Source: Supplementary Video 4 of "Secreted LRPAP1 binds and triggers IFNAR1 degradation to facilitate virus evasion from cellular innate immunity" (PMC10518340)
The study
The authors ask how the host protein LRPAP1, which can be found inside cells and in the medium, relates to virus infection and to type I interferon signalling. One part looks at IFNAR1, a subunit of the interferon receptor in the cell membrane.

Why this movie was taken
It is the treated half of a live-cell pair; Supplementary Video 3 shows cells given PBS instead. Human HEK-293T cells were transfected for 48 h with a plasmid for eGFP-tagged IFNAR1, then stained with CellMask (cell membrane dye) and Hoechst 33342 (nuclei). They were kept with 200 nM recombinant LRPAP1 on ice for 30 min, then recorded at 37 °C with CO2 for 1 h. No virus is mentioned for this experiment. Single panel. The paper does not list the colours; from the dyes, green should be eGFP-IFNAR1, red CellMask and blue nuclei. The last frame is labelled 60 min; the frame interval is not given. Scale bar 10 µm. The edges of a software window and a mouse pointer are visible.

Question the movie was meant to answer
What happens to the amount and location of tagged IFNAR1 in living cells over an hour with recombinant LRPAP1?

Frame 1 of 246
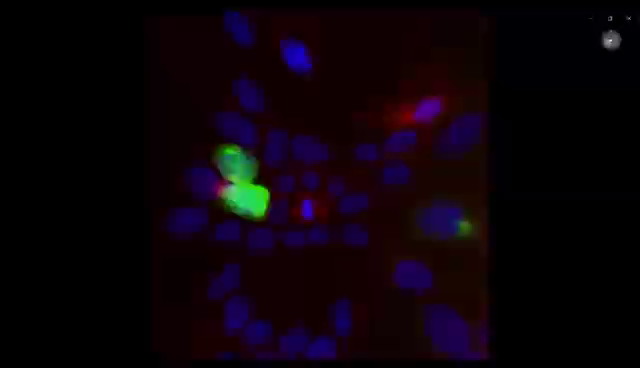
These HEK-293T cells carry the type I interferon receptor, whose IFNAR1 and IFNAR2 subunits normally bind interferon at the plasma membrane and signal through TYK2 and JAK1 to STAT proteins. IFNAR1 supply sets sensitivity: new receptor travels through the ER and Golgi to the surface, while ubiquitinated receptor is endocytosed and degraded in lysosomes. LRPAP1 is best known as an ER chaperone for LDL-receptor family proteins, but here it is supplied from outside. Ice lets it bind while endocytosis is nearly stopped; warming restores trafficking, so the hour tests whether tagged IFNAR1 stays, relocates or is lost.

At the start, two touching cells hold abundant eGFP-IFNAR1, and a third, distant cell has a small patch beside its nucleus. Most Hoechst-stained neighbours show none, as expected if few cells express the plasmid strongly. The upper cell of the pair has more receptor toward one edge and less over the nucleus; its partner is filled with signal, probably including overexpressed receptor in the ER and Golgi, though saturation and coarse compression prevent separating that from surface receptor. CellMask is strong around only a few cells, so it outlines membranes poorly. One compact, bar-shaped nucleus nearby is probably a metaphase plate, suggesting that the culture is still dividing.

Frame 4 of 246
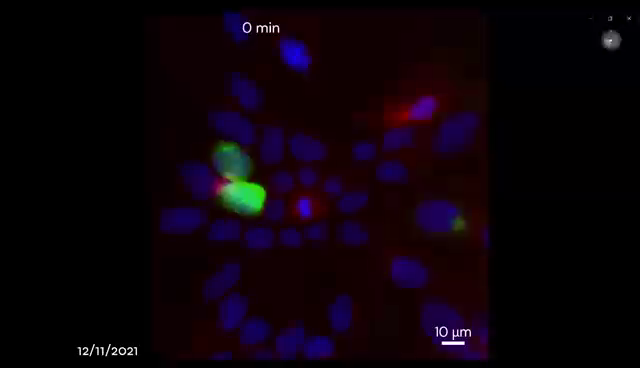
IFNAR1-eGFP already looks weaker in the less heavily loaded cells, though it is too early to call this receptor degradation. The upper cell of the pair loses about a third of its signal, most clearly over its nucleus, while its edge stays brighter. The small patch beside the distant cell's nucleus also fades. The lower cell remains nearly full, but its saturated signal could hide a modest loss.

The drop comes in one step, still labelled 0 min, as all the nuclei shift together, so this is probably a newly acquired image. Focus drift, perhaps from warming, could contribute, and bleaching is possible too. Hoechst does not fade comparably. If receptor is really being lost, endocytosis resuming at 37 °C would probably feed it to lysosomes, where acid also quenches eGFP, but no internalised vesicles are resolved here.

The probable metaphase plate has not split, so its chromosomes have not visibly entered anaphase.

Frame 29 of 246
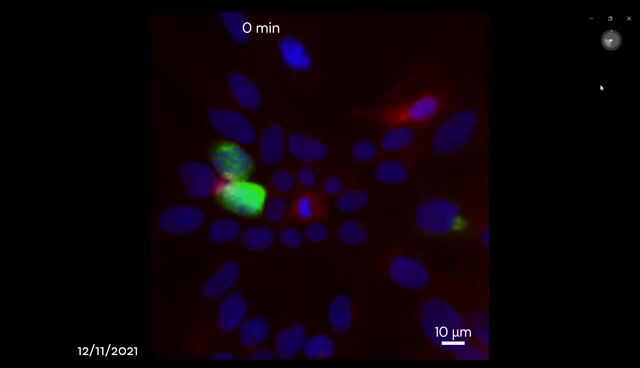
IFNAR1-eGFP holds steady here, with no progressive loss or movement in any of the three expressing cells. Nothing else moves either: nuclei and receptor pattern are unchanged, so this is one image held on screen. The plateau therefore does not show that receptor trafficking is idle, and it does not settle whether the earlier drop was real loss, bleaching or focus.

The now sharper picture shows IFNAR1 mottled over the upper cell's nucleus and stronger at one edge, which fits receptor in surface membrane and ER above and below the nucleus. Its partner is still heavily loaded, but less so toward one side. In the distant cell, receptor sits in a small lobed cluster against the nucleus, possibly Golgi or endosomes, though no marker identifies it. These are the pools to follow for a LRPAP1 effect.

The probable metaphase plate is still a compact bar.

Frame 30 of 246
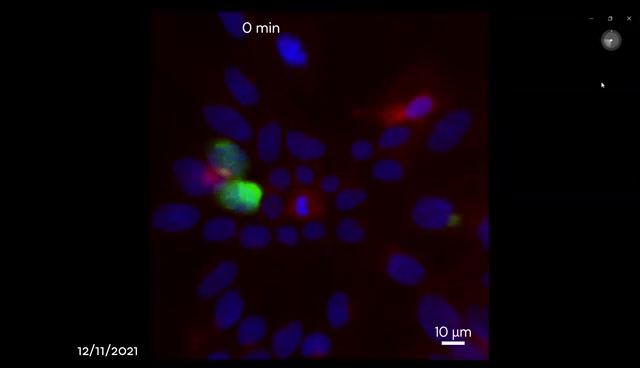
The expressing cells now hold less IFNAR1-eGFP, in a second step down of roughly a third in the upper cell of the pair. The lower cell loses signal over the side facing its CellMask-bright neighbour, so its nucleus shows through, while the opposite end stays intense. The upper cell keeps a brighter edge, and the distant cell's perinuclear cluster fades. Hoechst and CellMask hold up much better, arguing against a general loss of light.

The whole field shifts again with this step, so each acquired image is probably held for many frames. Within it, CellMask-rich membrane beside the pair also moves on its own, by about 3 µm toward the upper cell, so membrane there is active after warming.

Internalisation with lysosomal degradation or acid quenching of eGFP could explain the receptor fall, but no vesicles are resolved. Selective eGFP bleaching remains possible, and the intense end may only appear spared because it is saturated. The PBS cells are needed to separate a LRPAP1 effect from these. The probable metaphase plate remains unsplit.

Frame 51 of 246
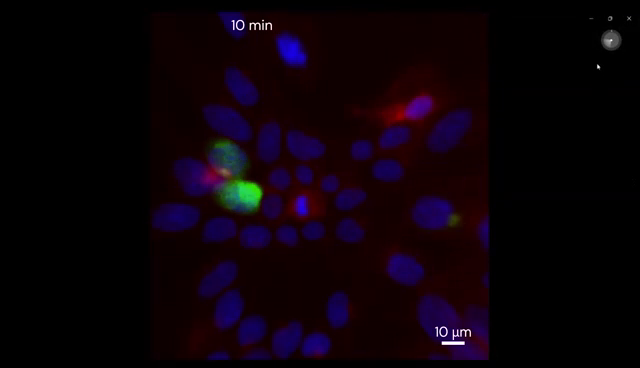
The IFNAR1-eGFP pools hold at their reduced level, with no further loss or redistribution as the label changes to 10 min. The lower cell of the pair keeps its intense end and dimmer side, the upper cell its brighter edge, and the distant cell its faint perinuclear cluster. Because nuclei and receptor pattern barely differ across the label change, this is probably one held image, so the plateau does not show that receptor turnover has stopped.

The second drop, which I placed at 0 min, may therefore belong to the 10 min image. Ten minutes at 37 °C is enough for endocytosis to restart and for some eGFP to be quenched in acidic compartments, but extensive lysosomal degradation would be fast. Bleaching remains possible.

The probable metaphase plate is still unsplit. Cold destabilises many spindle microtubules, so recovery from ice could delay anaphase, though a held image cannot show a delay.

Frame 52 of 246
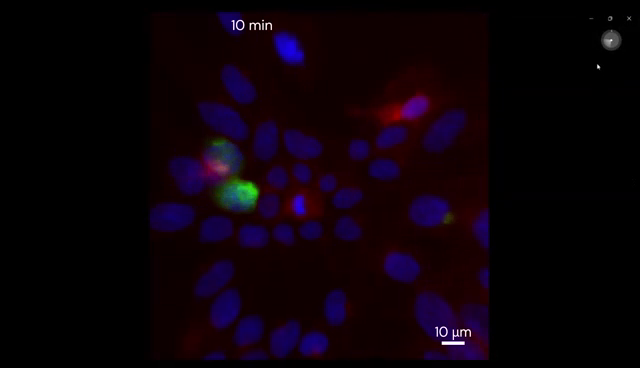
All three expressing cells lose IFNAR1-eGFP again, in a third step that arrives with another shift of the whole field. The lower cell of the pair shows it best: its intense end shrinks to a bright outer margin and a mottled patch, and more of the nucleus shows through. This end is therefore fading too, and its earlier sparing was probably saturation. The upper cell keeps a thin bright edge and fainter haze, and the distant cell's perinuclear cluster shrinks. Hoechst stays nearly steady and CellMask does not fade, so the loss is selective for the tagged receptor.

CellMask-rich membrane moves a further 3 µm or so and now lies over the lower part of the upper nucleus. It probably belongs to a neighbouring process or a small cell sliding over the pair, and no IFNAR1 visibly travels with it.

Repeated decline fits ongoing endocytosis with lysosomal degradation or acid quenching of eGFP, but the signal drops throughout each cell without gathering into visible vesicles. LRPAP1 acting at the surface should reach ER-held receptor only slowly, whereas eGFP bleaching would dim every pool together, so bleaching remains a serious alternative. The probable metaphase plate is still unsplit.

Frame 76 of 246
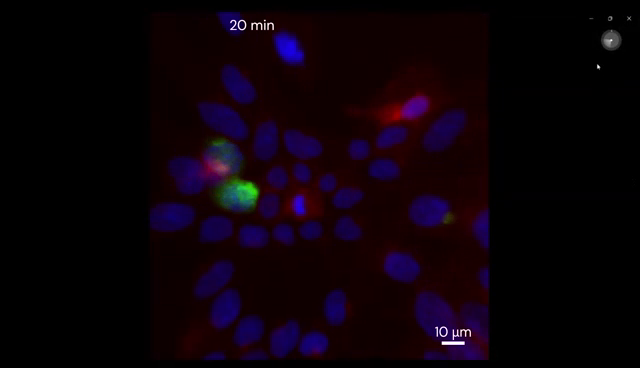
The remaining IFNAR1-eGFP neither fades nor moves visibly over this interval, although the label changes from 10 to 20 min. The paired cells keep their bright margins and mottled interiors, and the distant cell keeps its faint perinuclear cluster. Nuclei also stay in place, so this is probably one held image and not evidence that receptor turnover has paused. The third drop, which I left under 10 min, may therefore belong to the 20 min image.

What persists is informative: the margins, where surface receptor probably contributes most, remain among the brightest regions. If LRPAP1 were driving only surface IFNAR1 into endosomes, the edge should dim before internal pools. It has not obviously done so, although edges that started saturated could hide loss. In interferon-stimulated RPE1 cells, IFNAR1 reaches lysosomes by 20 min, is reduced after 1 h and undetectable after 2 h (PMC5150223). More than half of the upper cell's signal has already gone here, which is fast by that standard, so bleaching may contribute.

The probable metaphase plate is still unsplit, which is not clearly abnormal at 20 min.

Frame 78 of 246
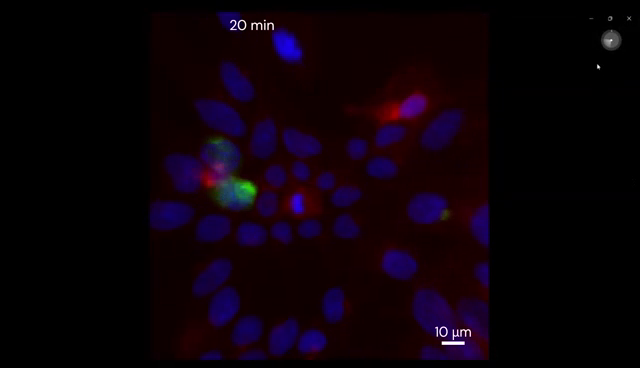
IFNAR1-eGFP falls a fourth time in the paired cells, in a new image that again arrives with a small shift of the field. The lower cell loses signal over most of its nucleus and keeps a strong pool only at one outer corner. The upper cell loses over a third of its remaining signal, more from the haze over the nucleus than from its thinning bright edge. The distant cell's cluster becomes smaller, but its core hardly dims. Hoechst remains nearly steady, so the loss is still selective for the tagged receptor.

CellMask-rich membrane draws back almost 5 µm from the upper nucleus and resolves into two spots, the brighter one between the cells. Its advance was therefore reversible, as expected for a motile process or small cell.

The upper cell's edge is now dimming too, so surface receptor could be contributing, as LRPAP1-driven endocytosis would predict. Yet the interior falls at least as fast, no vesicles are resolved, and repeated stepwise loss would also follow if each exposure bleached some eGFP. The PBS cells remain the deciding comparison. The probable metaphase plate is still a single bar.

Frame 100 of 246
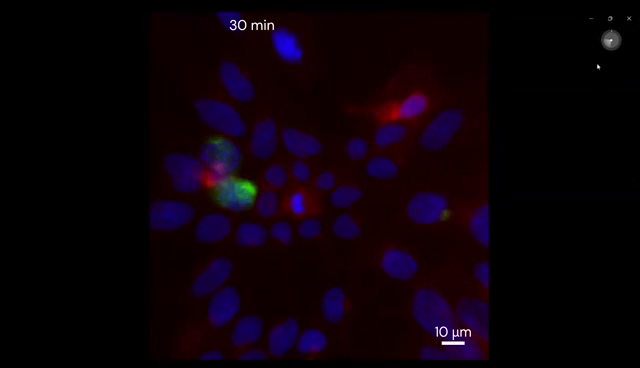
The remaining IFNAR1-eGFP holds its level and position as the label passes from 20 to 30 min. The lower cell of the pair keeps its strong outer-corner pool, the upper cell its thin bright edge, and the distant cell its small perinuclear remnant. Nuclei stay in place too, so this is probably still the 20 min image, and it says nothing about receptor turnover at 30 min.

The lower cell's surviving pool is a broad patch beside the nucleus as well as a margin. It could therefore include receptor stacked in the Golgi or ER, which LRPAP1 outside the cell would not reach directly. The lack of vesicles is also weaker evidence against endocytosis than I implied: eGFP dims strongly at lysosomal pH, and small early endosomes may be lost in this coarse image.

The probable metaphase plate is unchanged, as a held image would show.

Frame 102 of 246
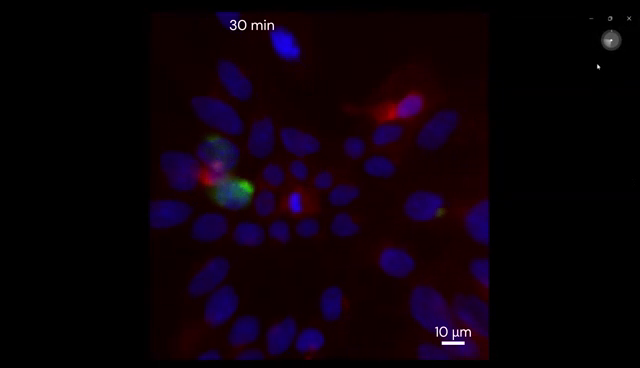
The paired cells lose IFNAR1-eGFP a fifth time, in a new image under the 30 min label. In the lower cell the pool shrinks to a compact patch at its outer corner, with fainter mottled signal over the rest of the nucleus; the upper cell retains a faint edge cap and weak haze. The distant cell's small remnant hardly dims. Hoechst and CellMask hold, so the loss remains selective for tagged receptor.

By 30 min, endocytosis and lysosomal delivery could plausibly have removed surface receptor. The upper cell has lost roughly a quarter to a third of what remained at every image so far. A constant fraction per image is what bleaching by each exposure would give, but first-order degradation between regularly spaced images looks the same. The lower cell's surviving patch may simply have started brightest, or be internal receptor that extracellular LRPAP1 cannot reach.

The probable metaphase plate is still unsplit. Thirty minutes is fairly long for metaphase, so recovery from cold or light stress may be delaying anaphase.

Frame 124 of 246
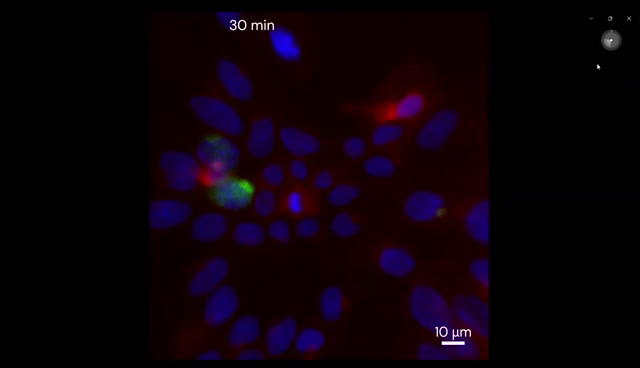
The expressing cells show no further IFNAR1-eGFP loss or redistribution within this 30 min image. The lower cell of the pair keeps its bright outer pool and mottled receptor over much of its nucleus, and the upper cell its faint edge cap. Nuclei stay fixed as well, so this is probably a held image, and the plateau says nothing about receptor turnover.

The lower cell's bright pool follows the outer margin while mottling covers the nucleus. That fits receptor in surface membrane and ER, so both pools probably persist at reduced levels, more than a purely surface-directed removal would predict.

The distant cell's remnant glows in the CellMask channel as well as the receptor channel, and its peak has hardly fallen since the third drop while the paired cells lost a third or more. It may therefore be mostly autofluorescent material such as a lysosomal residue. An endosome holding both receptor and CellMask is less likely but not excluded.

The probable metaphase plate remains a single bar.

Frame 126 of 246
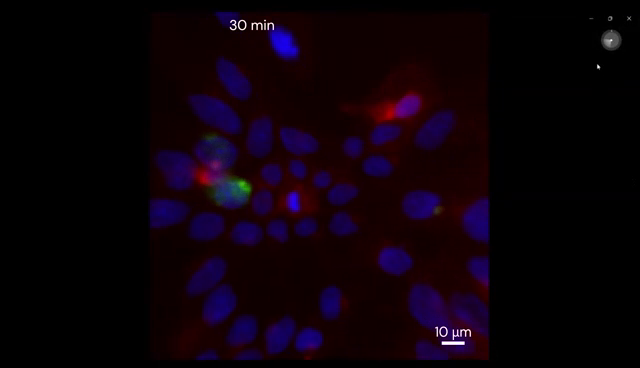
The paired cells lose a little more IFNAR1-eGFP, in a sixth step that again comes with a shift of the whole field and so is probably a new image. In the lower cell, receptor thins over the nucleus and along the far side, leaving the outer pool as a narrower bright strip. The upper cell's haze and edge cap also weaken, and the distant cell's remnant just persists. Hoechst remains steady.

This loss looks smaller than the early ones. If a roughly constant fraction disappears each time, absolute losses shrink as receptor runs down, but degradation and bleaching both predict that. The label still reads 30 min, so either two images share it or it lags; the drops cannot be converted into a receptor half-life.

Surface and perinuclear pools still fade together, without visible transfer of receptor from edge to vesicles. The probable metaphase plate is unsplit in this new image, so the cell has not visibly entered anaphase.

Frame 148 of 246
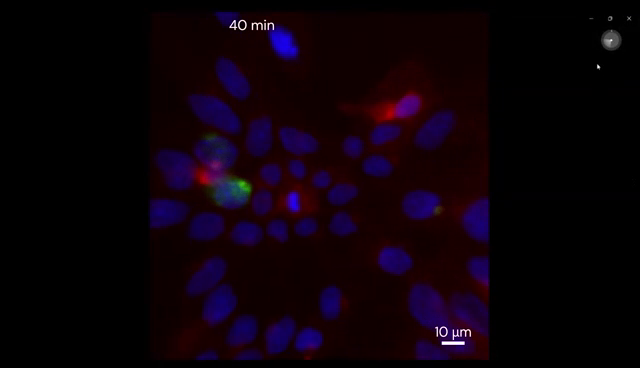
IFNAR1-eGFP shows no further clear loss or relocation in the three expressing cells as the label passes from 30 to 40 min. The lower cell of the pair keeps its bright outer strip and mottled receptor over the nucleus, the upper cell its faint edge cap, and the distant cell its small remnant. This is again probably one held image, so it does not show that receptor turnover has stopped.

The sixth drop, which I left under 30 min, came just before the label changed and so may belong to 40 min. Seven images have now been shown for similar stretches, while the labels change irregularly. If the images are evenly spaced, they are nearer six minutes apart than ten. The lower cell's loss is slowing more than the upper cell's, which could reflect receptor removal partly offset by new receptor from the plasmid, or a less accessible pool.

If so, the probable metaphase plate was still unsplit at about 40 min, which strengthens the case for delayed anaphase, though cold, light and dye remain possible causes.

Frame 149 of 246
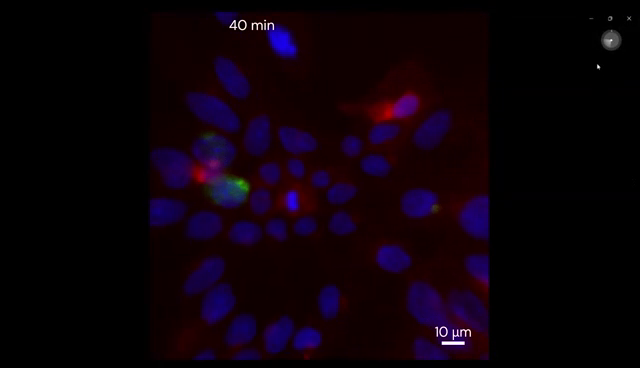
The paired cells lose a little more IFNAR1-eGFP, in a seventh step that again comes with a shift of the whole field. The lower cell's outer pool dims and contracts slightly, with mottled receptor still over the nucleus. The upper cell loses about a fifth of what remained, chiefly perinuclear haze, and its edge cap weakens only slightly. The distant cell's remnant does not measurably fade, as expected if it is largely autofluorescence. Hoechst and CellMask change little, so the loss remains mainly in tagged receptor.

No pool refills as another shrinks, so this gives no sign of receptor moving from surface to an internal store. Continued endocytosis and lysosomal removal could do this, but so could bleaching with each exposure. This new image also falls under the 40 min label, so two images may share that label.

The probable metaphase plate remains a single bar, so anaphase still has not begun, which supports a mitotic delay without identifying its cause.

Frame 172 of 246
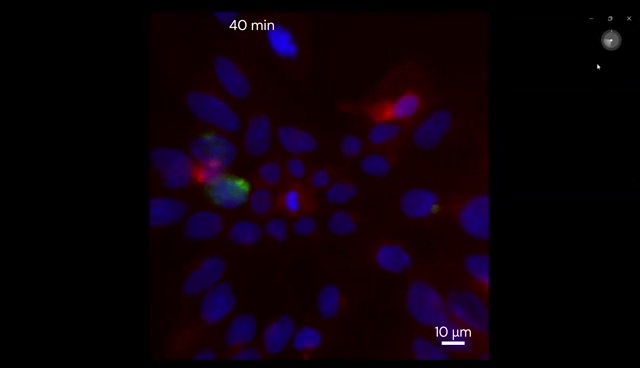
The expressing cells show no further loss or relocation of IFNAR1-eGFP. The lower cell of the pair keeps its clumped outer pool and mottled receptor over the nucleus, the upper cell its faint edge cap and haze, and the distant cell its small remnant, which still carries signal in the CellMask channel too. Nuclei barely move and the label stays at 40 min, so this is probably one held image and says nothing about whether receptor turnover has slowed.

The held images last similar numbers of frames, so they were perhaps taken at regular intervals, with labels that only loosely follow them. On that reading the early losses were larger in amount, but in the upper cell the fraction lost per image has changed little, roughly a fifth to a third each time. That looks more like one steady process, biological or optical, than rapid removal of a surface pool followed by a stable remainder. The lower cell is slowing more clearly.

The probable metaphase plate is still a single bar, which adds no new evidence of mitotic delay.

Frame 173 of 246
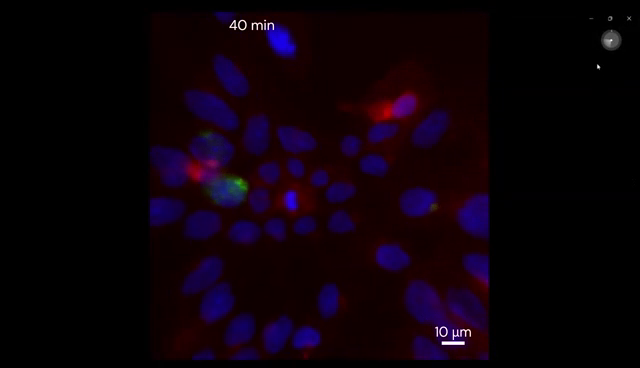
IFNAR1-eGFP falls slightly again in an eighth step, which comes with another shift of the whole field and so is probably a new image. The lower cell of the pair loses only about a tenth of its signal, from both its clumped outer pool and the mottled receptor over its nucleus. The upper cell loses about a fifth, more from haze than from its edge cap. The distant cell's remnant is nearly unchanged, and Hoechst stays nearly steady.

The lower cell keeps nearly the same receptor pattern as it dims. Now that the outer pool is no longer saturated, this is more informative than the early drops: selective surface removal should change the balance between margin and interior, whereas eGFP bleaching would lower both together. Degradation drawing on all pools could also do so, and ER membrane lying near the edge would blur the distinction. The upper cell's edge outlasting its interior is also not what surface-first removal predicts. No receptor-filled vesicles appear.

The probable metaphase plate remains a single bar in this new image, lending further support to a mitotic delay.

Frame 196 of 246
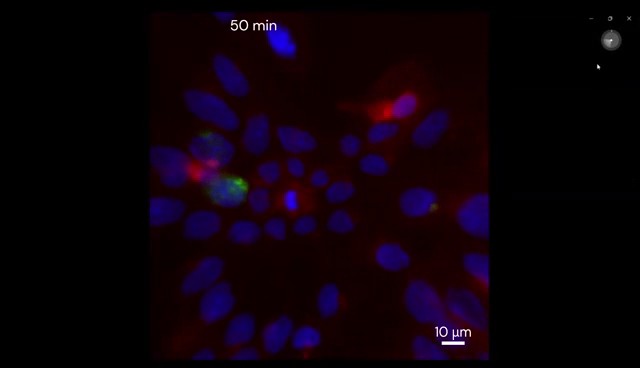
The three expressing cells show no further clear loss or relocation of IFNAR1-eGFP as the label passes from 40 to 50 min. The lower cell of the pair keeps its clumped outer pool and mottled receptor over the nucleus, the upper cell its faint edge cap, and the distant cell its small remnant. Nuclei also stay fixed, so this is probably still one held image, and it does not show that receptor turnover has stopped.

The label changed soon after the eighth drop, so that drop, which I left under 40 min, may belong to 50 min. A measurable reserve of tagged receptor would then survive late into the treatment. Continued synthesis from the plasmid, or ER and Golgi receptor out of reach of extracellular LRPAP1, could sustain it, but incomplete bleaching would also leave a remnant.

The probable metaphase plate is still a single bar, which adds no independent evidence of mitotic delay.

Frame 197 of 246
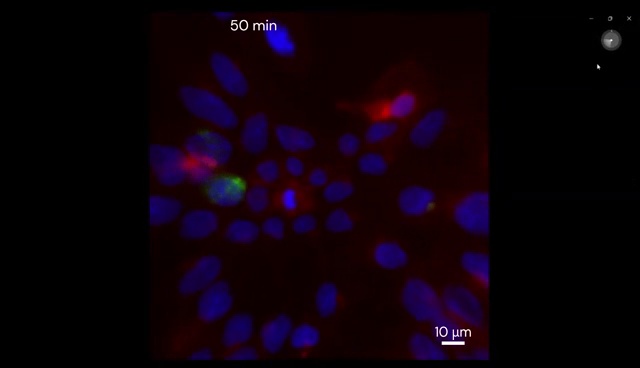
The paired cells now diverge in a ninth step: the upper cell loses about another fifth of its tagged IFNAR1, while the lower cell loses only a few percent and keeps its outer pool and mottled interior. The step again comes with a shift of the whole field and so is probably a new image. The distant cell's remnant is unchanged, and Hoechst stays nearly steady. Uniform bleaching should take similar fractions from both cells, so a slower or replenished pool in the lower cell is a better fit, though black clipping exaggerates loss from dim signal. No receptor-filled vesicles appear.

CellMask-rich membrane beside the pair changes from two spots into a longer band, about 16 µm, reaching over the lower part of the upper nucleus. It made a similar advance early in the recording before drawing back, so this is probably a motile process or small cell, and it is not matched by any transfer of IFNAR1.

This new image carries the 50 min label, so moving the eighth drop to 50 min was insecure. The probable metaphase plate remains one bar, extending the apparent mitotic delay.

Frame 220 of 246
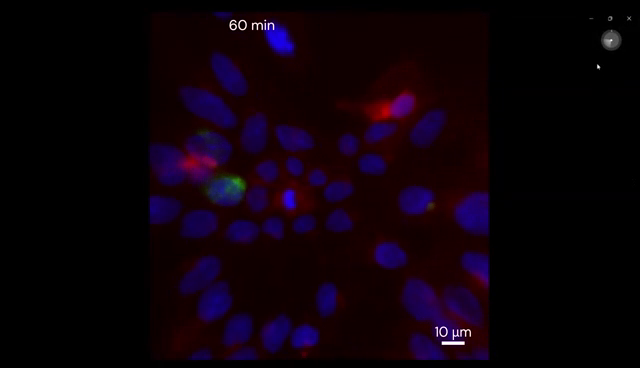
IFNAR1-eGFP shows no further clear loss or relocation as the label passes from 50 to 60 min. The lower cell of the pair keeps its outer pool and mottled receptor over the nucleus, the upper cell its faint edge cap, and the distant cell its small remnant. Nuclei and the CellMask-rich band also stay put, so this is probably still the image that brought the ninth drop, and it does not show that turnover has stopped by the hour.

My earlier acid-quenching argument needs a condition: if eGFP sits on IFNAR1's cytosolic tail, which the background does not state, it would face lysosomal acid only after the receptor is sorted into vesicles inside multivesicular bodies. Endocytosis alone would then move the signal without dimming it, yet no such movement has been resolved. Degradation after sorting, or bleaching, would better explain the overall loss.

The probable metaphase plate remains a single bar.

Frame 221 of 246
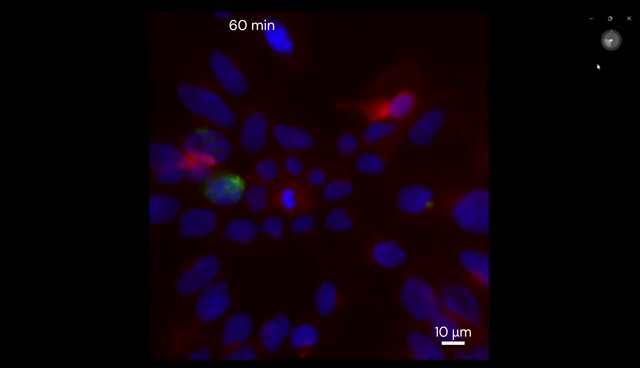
The expressing cells end the hour with much less tagged IFNAR1 but a similar receptor layout. A tenth drop arrives as the whole field shifts, so this is probably a new image under the 60 min label. The lower cell of the pair loses only a few percent and its clumped outer pool stays brightest. The upper cell loses about another fifth, so that a faint cap outlasts nearly all its haze, and the distant cell's remnant is unchanged. Hoechst is nearly steady, and the CellMask-rich band by the pair keeps its form.

Loss without visible relocation fits degradation that outpaces new synthesis, with a reserve left in the lower cell; without compartment markers it could lie in ER, Golgi or surface membrane. Bleaching of eGFP can contribute, but the lower cell's near-plateau beside a still-fading partner is hard to get from uniform bleaching alone.

The probable metaphase plate remains one bar, so anaphase has not visibly begun by the 60 min label, consistent with mitotic delay or arrest of unknown cause.

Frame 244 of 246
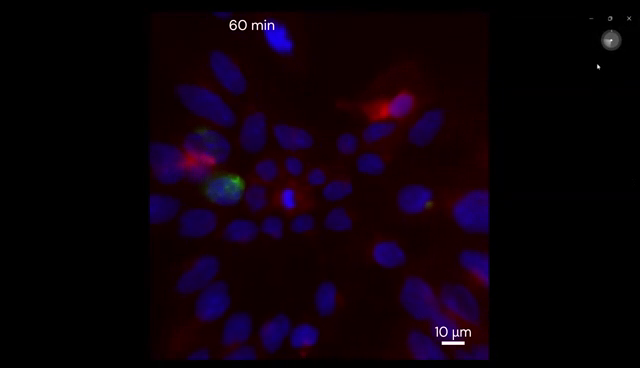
The expressing cells show no further loss or relocation of IFNAR1-eGFP. The lower cell of the pair keeps its bright outer pool and lacy receptor over the nucleus, the upper cell its faint cap, and the distant cell its small remnant. Nuclei stay fixed, so this is probably the same 60 min image and does not show that turnover has stopped.

Over the hour, displayed receptor signal falls to about a twentieth in the upper cell and a sixth in the lower, while Hoechst loses only about a tenth and no receptor-filled vesicles appear. Cells given PBS in the paired movie also fade, but keep roughly half to two-thirds of their unsaturated signal and bright clusters beside the nucleus. Some bleaching is therefore likely, and the extra loss here is compatible with LRPAP1 speeding IFNAR1 degradation. One field of each, with unstated exposure and display settings, cannot prove it.

The probable metaphase plate remains one bar, about 8 by 4 µm. That cell shows no tagged receptor, so its apparent delay more likely reflects cold, light or dye than IFNAR1 overexpression, though LRPAP1 reached it too.

